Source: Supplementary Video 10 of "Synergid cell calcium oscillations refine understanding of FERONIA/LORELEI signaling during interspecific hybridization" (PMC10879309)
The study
The authors open pistils, lay the ovules on pollen growth medium, and use confocal time-lapse imaging to measure calcium in Arabidopsis thaliana synergid cells (which flank the egg) as pollen tubes arrive. They compare wild-type, mutant and other-species pollen on wild-type and mutant females.

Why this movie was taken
It is the wild-type female x myb97,101,120 triple-mutant pollen cross (same species; frame label WT_Athaliana_myb_Athaliana). The mutant lacks three pollen tube transcription factors that control signaling genes, including RALF peptides. The female expresses the FRET calcium sensor YC3.60 in synergids (pMYB98:YC3.60). Red/pink is pollen-expressed red fluorescence. The blue-green-yellow area appears to be the YFP/CFP ratio within the drawn synergid regions, probably yellow for higher calcium; no colour key is given. The purple background channel is not explained. Single tilted panel, 361 frames; methods state one image per 10 s, from before contact to 1 h after. No printed clock or scale bar.

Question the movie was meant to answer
What, if anything, happens to synergid calcium when a myb triple-mutant pollen tube arrives, and what becomes of the tube and the synergids?

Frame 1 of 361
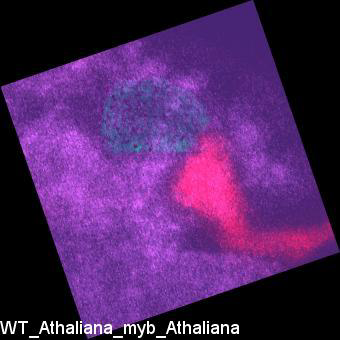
Two synergid cells sit beside the egg at the ovule's entrance, the micropyle. They secrete LURE peptides that guide the pollen tube in, and their infolded wall, the filiform apparatus, carries the receptor kinase FERONIA. In wild-type crosses, other work shows that an arriving tube sets off synergid calcium oscillations; the tube then bursts, releasing its two sperm, and the receptive synergid dies. Tubes lacking MYB97, MYB101 and MYB120 are still attracted, but typically keep growing inside the ovule without bursting. The cross therefore asks whether a tube missing MYB-controlled signals, including RALF peptides, can still trigger the synergids' calcium response.

The mutant tube has already been guided to the ovule: its fluorescent cytoplasm bends in from outside and narrows to an end right at the edge of the synergid region. Whether membranes touch can't be judged in this one optical plane. The tube appears intact, with its signal confined and none spread through the synergids. Its broad portion just behind the end may be a bend or overlapping lengths of tube rather than true swelling. The synergids look near rest, with a low YC3.60 ratio throughout; the few higher spots along their border are probably noise where sensor signal is weak.

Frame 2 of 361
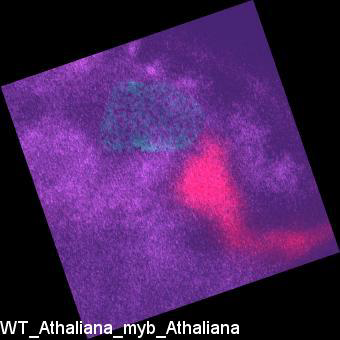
Neither partner has visibly responded over this first interval, nominally 10 s. The synergids still hold a low YC3.60 ratio with no rise spreading from the side nearest the tube. The slightly higher patches have moved to other places along the border, which supports reading them as noise rather than a local calcium source.

The mutant tube remains intact, its cytoplasm confined and its end still at the synergid edge. Its broad portion and the length leading in from outside look narrower and dimmer, but the surrounding ovule tissue changed texture at the same time, so a small focus shift is the likely cause, not shrinkage or leakage. Arabidopsis tubes typically extend only a few micrometres per minute, so little tip advance would be expected in 10 s. One quiet step can't show whether the synergids have failed to sense this tube: in wild-type crosses, calcium oscillations begin around physical contact, which may not have happened yet.

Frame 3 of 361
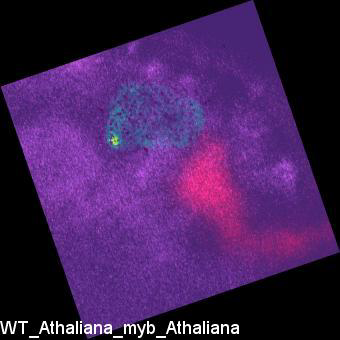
The synergids show no general calcium response yet: the YC3.60 ratio stays low across nearly the whole region, including the part nearest the tube. The exception is one tiny, sharply higher spot at the border on the side away from the tube. A real local calcium rise there is possible, but a signal set off by contact would more likely appear first where the tube meets the filiform apparatus and then spread through cytoplasm. This spot has no surrounding gradient and mixes high and low pixels, so it is more likely ratio noise where little sensor lies in focus. Persistence or spread in later frames would argue otherwise.

The mutant tube has not burst. Its cytoplasmic signal dims along the end, broad portion and trailing length together, with none appearing in the synergids, whereas discharge would spill cytoplasm from the tip. The surrounding ovule tissue also blurs again, so continuing focus drift probably explains the dimming, and the tip's slightly lower reach can't be read as retraction.

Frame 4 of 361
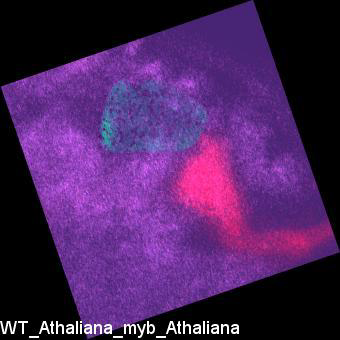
The mutant tube has kept its cytoplasm. Its fluorescence is bright and sharp-edged again along the end, broad portion and trailing length, which a tube that had leaked or burst could not do. The surrounding ovule tissue sharpens at the same time, so the earlier dimming was focus drift. The tube's end again meets the edge of the synergid region, but with the focus changing this can't be counted as growth.

The synergids remain near rest, with a low YC3.60 ratio across most of the region and no rise beside the tube. The sharp spot on the far side did not persist; a weaker, longer patch now lies along the same border. Its return to that side leaves room for a small local calcium difference, but its shape and strength changed with focus, so a thin, poorly sampled edge of cytoplasm is still likelier. Neither patch spreads inward as a contact-triggered wave would. If the tube is already touching, any response has yet to become visible.

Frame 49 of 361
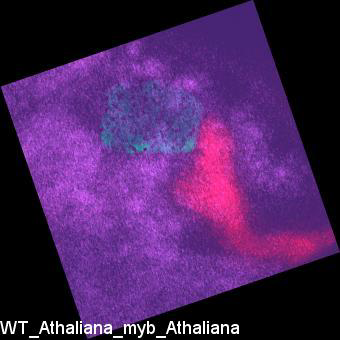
The mutant tube is still growing, and it is advancing along the flank of the synergids rather than bursting. Over a nominal 7.5 minutes its end creeps forward by roughly half a tube width, and the front part fills into a thicker, blunt column. This extension builds over many frames, unlike the earlier focus flicker. It is slow for an Arabidopsis tube, perhaps because the tube is slowing near the synergids, as wild-type tubes do, or because part of its path lies out of plane. The side of the broad portion dims as the front fills, probably because cytoplasm is moving forward with the tip, though a focus change could contribute.

The synergids still show no sustained or cell-wide calcium rise despite this close apposition. Small high-ratio patches keep changing place along their border, still most like edge noise. One now lies beside the tube, where a contact response might begin, but it would need to persist or spread to count. These sparse samples could miss a brief spike.

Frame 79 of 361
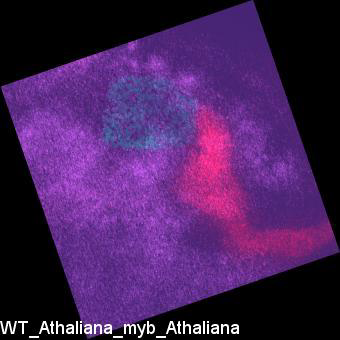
The synergids probably begin responding in this interval, with two brief YC3.60 ratio pulses about 3.5 minutes apart. The first, early on, starts at the border facing the tube's end, runs along that side within 10 s, and appears on the border away from the tip another 10 s later. The second fills the corner beside the tube's flank, reaching its peak about 50 s before this frame, with weaker patches along the adjoining border. Each lasts only some 30 to 40 s and returns to the low ratio, as expected if calcium enters and is pumped out again. Both start on the side next to the tube, and nearby tissue stays still, so a real local influx is more likely than the drifting edge noise of earlier frames. The interior hardly changes, and two pulses can't yet show a rhythm.

The mutant tube remains unburst and its tip grows about a third of a tube width along the synergid flank, while the ovule tissue beside it moves far less. Its trailing length and broad portion dim gradually while the front stays bright, probably through forward movement of cytoplasm, focus drift or bleaching; no cytoplasm appears in the synergids.

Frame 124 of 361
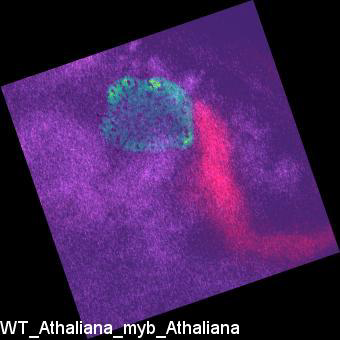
The synergids now pulse repeatedly, and the pulses along the border facing the tube's tip come at an even interval. A weak one appears soon after the last frame, a strong one about 200 s later, and the strongest so far another 200 s after that, 10 s before the current frame, which catches its decline. Each lasts about 20 s. The latest begins at the border beside the tip and within 10 s extends around the adjoining border away from the tube, grading inward, while the rest stays low. That order is expected if calcium enters near the tube and spreads through peripheral cytoplasm before being cleared. A separate pulse, about 40 s before the strongest, runs along the opposite border and the corner beside the tube's flank, so a second part of the region, perhaps the other synergid, may fire on its own. Thin edges can exaggerate the heights, but noise wouldn't keep such timing.

The mutant tube remains unburst, with its end about a quarter of a tube width farther along the synergid flank. Its broad side portion fades while the main column stays bright; either cytoplasm moved forward from that part, or an overlapping length left the optical plane.

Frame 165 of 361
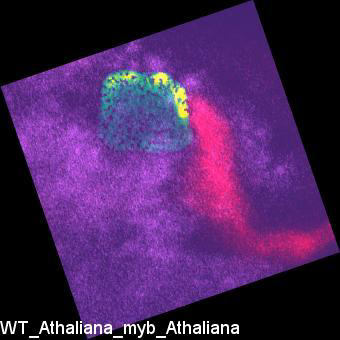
The synergids continue a regular series of brief calcium pulses beside the tube's tip. The rise at the previous frame is gone 10 s later. After about 3 minutes at low ratio, a pulse lights the border facing the tip and the adjoining border for about 20 s; another follows 200 s later and is still high in the current frame. With the two before them, four strong pulses now come 200 to 210 s apart. Each starts or is strongest at the border beside the tip, with the adjoining border following within about 10 s, while the opposite side stays comparatively low. This fits oscillating calcium entry near the tube, with pumping between pulses, much as other work describes when a wild-type tube reaches the synergid (PMC6358865). The region's outline swells at each pulse, but the tube and surrounding tissue don't jump with it, so tissue movement is an unlikely cause. The very high values still lie where the cytoplasm is thin and poorly sampled, so their size is uncertain.

The mutant tube remains unburst, with its end against the flank and only a small advance. Its column dims partway along, then refills, and the broad side portion returns, so changing focus explains the earlier fading better than cytoplasm moving forward.

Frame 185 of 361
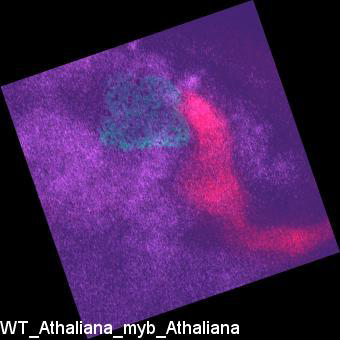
The synergids fire again on schedule: a fifth strong pulse at the border facing the tube's tip peaks about 180 s after the last, strengthening the case for a calcium oscillation. The previous rise is gone within 10 s of the last frame. The ratio stays low for about 2.5 minutes, then rises first in a small patch beside the tip and within 10 s becomes a broad crescent around the adjoining border, grading inward. It has mostly cleared 10 s later and is over by the current frame. Calcium entering near the contact site, spreading and then being pumped out would fit that order. A milder rise on the opposite border at the peak suggests the signal may reach beyond the tube side. Most of the interior stays low, perhaps because vacuole excludes the cytosolic sensor there or because the influx is confined to the periphery.

The mutant tube remains unburst. Its end advances about a quarter of a tube width toward the synergid border, probably by slow growth. Its middle dims while the front stays bright, and none of its cytoplasm appears in the synergids.

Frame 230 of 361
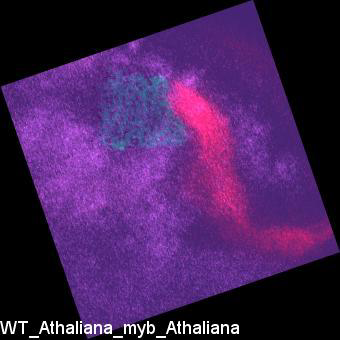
The synergids keep pulsing beside the tube's tip, but unevenly. A weak, drawn-out rise comes about 2.5 minutes after the last strong pulse. A strong one follows another 2.5 minutes later, holding the border facing the tip at a very high ratio for about 30 s. A weak rise, with a spot at the corner beside the tube's flank, is building as the interval ends. The strong pulse lasts longer than its 20 s predecessors. Calcium probably still enters at the tube side at intervals of roughly 2.5 to 3 minutes, with some cycles too small to show clearly in this plane. Repeated pulses need membrane and sensor that still work, so the synergids giving them are probably alive.

The mutant tube is still growing at its tip and now presses farther along, or over, the synergid flank. Over a nominal 7.5 minutes its blunt end advances by about 0.4 of a tube width while nearby ovule landmarks barely move, so this is growth rather than drift. The synergid border facing it recedes, probably because the tube indents the cell or passes over it. The tube's middle refills, then its broad side portion fades while the front stays bright. Focus or cytoplasmic redistribution could explain this; discharge does not, as no tube cytoplasm appears in the synergids.

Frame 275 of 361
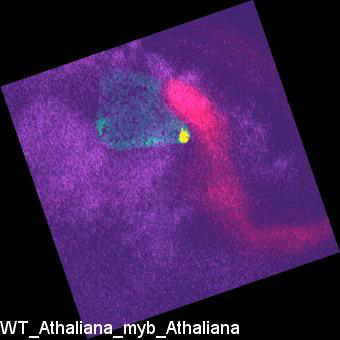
The synergids give their broadest and longest calcium pulse so far. It starts as a patch beside the tube's tip; 10 s later very high YC3.60 ratios also line the adjoining border and the corner beside the tube's flank, and over the next 20 to 30 s they spread along the border away from the tip and lift the interior, before clearing. The whole pulse takes about 50 s. The clear spread from the tip side, with the interior joining in last, is what a calcium wave through connected cytoplasm would give, and an edge error would not. About 2.5 minutes later another pulse appears at the tip-facing border alone, lasting about 50 s while the corner stays low. The corner then brightens by itself in the current frame. These separate responses suggest two partly independent regions, possibly the two synergids, though their shared wall can't be seen. Counting weak ones, tip-side pulses remain about 2.5 minutes apart, so the rhythm continues while its amplitude varies.

The mutant tube remains unburst and edges slightly farther against the synergids. Its front stays bright while the length behind dims, either because cytoplasm concentrates toward the tip or because that part leaves focus. No tube cytoplasm enters the synergids, which show no collapse.

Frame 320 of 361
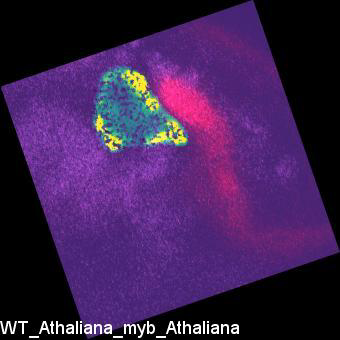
The synergids are now giving large, repeated calcium pulses that reach well inside the cells. The corner spot fades within 10 s, but about 30 s later a broad pulse fills the tube-facing side and the border away from the tip, lifting the interior. About 3 minutes on, the part beside the tip rises alone and stays high for some 50 s before the corner and the border away from the tip fire in turn. After a pause of about a minute, a small patch beside the tip and then the corner lead the next rise, which becomes general about 30 s later, peaks 20 s before the current frame and is now falling. Clear rises in the interior make an edge error an inadequate explanation, although thin borders may still exaggerate the peaks. The peaks are about 200 s apart for the general rises, but the corner can lag behind or lead the tip side. This supports two calcium domains, probably the two synergids, each stimulated by the tube.

The mutant tube remains unburst, its front pressed slightly closer. Its trailing length fades while a faint pollen-labelled strand elsewhere strengthens, so focus drift and bleaching are likelier than cytoplasmic loss. Even these large pulses bring no burst, and the synergids show no collapse.

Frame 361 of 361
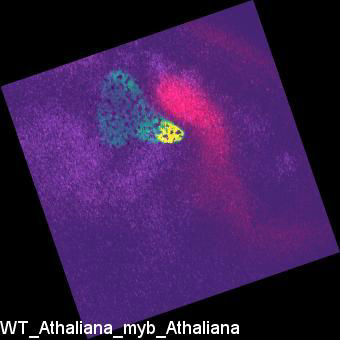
The synergids end the movie still pulsing strongly, now at shorter intervals, with neither partner visibly destroyed. The broad rise clears within 20 s. About 110 s after its peak the corner beside the tube's flank and the border away from the tip rise, while the part beside the tip changes little. About 80 s later the reverse happens: the part beside the tip fills to a very high ratio, with a fairly sharp limit against the rest. A general pulse follows after about 130 s, beginning in the corner and reaching the interior, and the corner is rising again as the recording stops. The alternation suggests two synergids firing partly out of step, though no cell border is visible. If the tapered corner is the micropylar end, which I can't confirm, the pulses that start there match earlier work, in which synergid oscillations begin at the micropylar pole and spread toward the chalazal pole (PMC6358865).

The mutant tube's tip shows no net advance in this plane and its front stays bright; the trailing fade has no matching spill. In that same work calcium peaks as the tube ruptures. Here repeated strong pulses bring no burst, so the synergids probably sense the tube but the tube does not answer, perhaps because MYB-controlled components are missing from it.

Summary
Synergids attract a pollen tube, sense its arrival and normally signal back so that it bursts. Here, the tube lacking MYB97, MYB101 and MYB120 starts at the synergid border, so the attraction step works. Over a nominal 60 minutes, its tip grows roughly two tube widths and curves along or over the synergids, slowing to little net advance by the end. This is slow for Arabidopsis, although growth out of the plane would be missed. The synergids answer with calcium pulses. The first two convincing pulses come at about 9 and 12 minutes. From about 17 to 30 minutes, five strong pulses follow at the tip-facing border, 180 to 210 s apart and about 20 s long, generally starting beside the tip. Weaker and stronger ones follow about every 2.5 to 3 minutes. From about 41 minutes the pulses last longer, run around most of the border and reach the interior; in the last 7 minutes they come every 80 to 130 s. Calcium probably enters near the tube, spreads and is cleared, although thin edges may exaggerate the peaks. The tube shows no discharge. The synergid region recedes on the tube side, probably because the tube presses on or overlaps it.

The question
The movie answers much of this for one ovule. The synergids give repeated and, for much of the recording, rhythmic calcium pulses as the mutant tube lies against them, so they can sense a tube without these MYBs. In other work, the receptor kinase FERONIA, its partner LORELEI and the channel MLO7 let pollen RALF peptides trigger synergid calcium entry (PMC12034098); the mutant tube may still release enough RALF or another signal. In the paper's wild-type cross, the synergids pulse about every 100 s early on. That series ends in one overwhelming rise, after which the tube empties and the synergid region shrinks abruptly to a narrow strip. Here no such final event comes by frame 361: the tube stays unburst, and the synergids still pulse, so at least the responding cells are probably alive with working sensor. The measured region loses roughly a sixth to a third of its area, but gradually and mainly from the tube side, unlike that collapse. The missing step is therefore probably the tube's burst rather than the synergids' first response. One ovule of each kind cannot separate a mutant effect from normal variation, and contact time is unknown.

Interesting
First, two parts of the synergid region can pulse separately: the part beside the tip, and the corner with the border away from it (frames 119, 262, 297 to 304, 329 and 337). These may be the two synergids firing out of step, or two regions of one cell. Confidence is moderate for separate firing, low for cell identity. Mark the plasma membranes and filiform apparatus and image in 3D.

Second, the synergid border becomes concave as the tube advances (frames 124, 230 and 361), while the pulses grow and reach inward. Pressure from the tube may add to calcium entry, or the larger contact may deliver more signal. The shape change is clear in this plane, but the cause is not. Press on synergids without a tube, and compare with a calcium-insensitive sensor.

Third, a faint pollen-labelled strand appears along the ovule's edge, away from the main tube, and strengthens steadily over the last 40 minutes or so (frames 180 to 361). Persistent synergids may be attracting a second tube, or this may be another length of the first coming into focus. Confidence is low. Trace tubes in 3D, or mix pollen carrying two different markers.

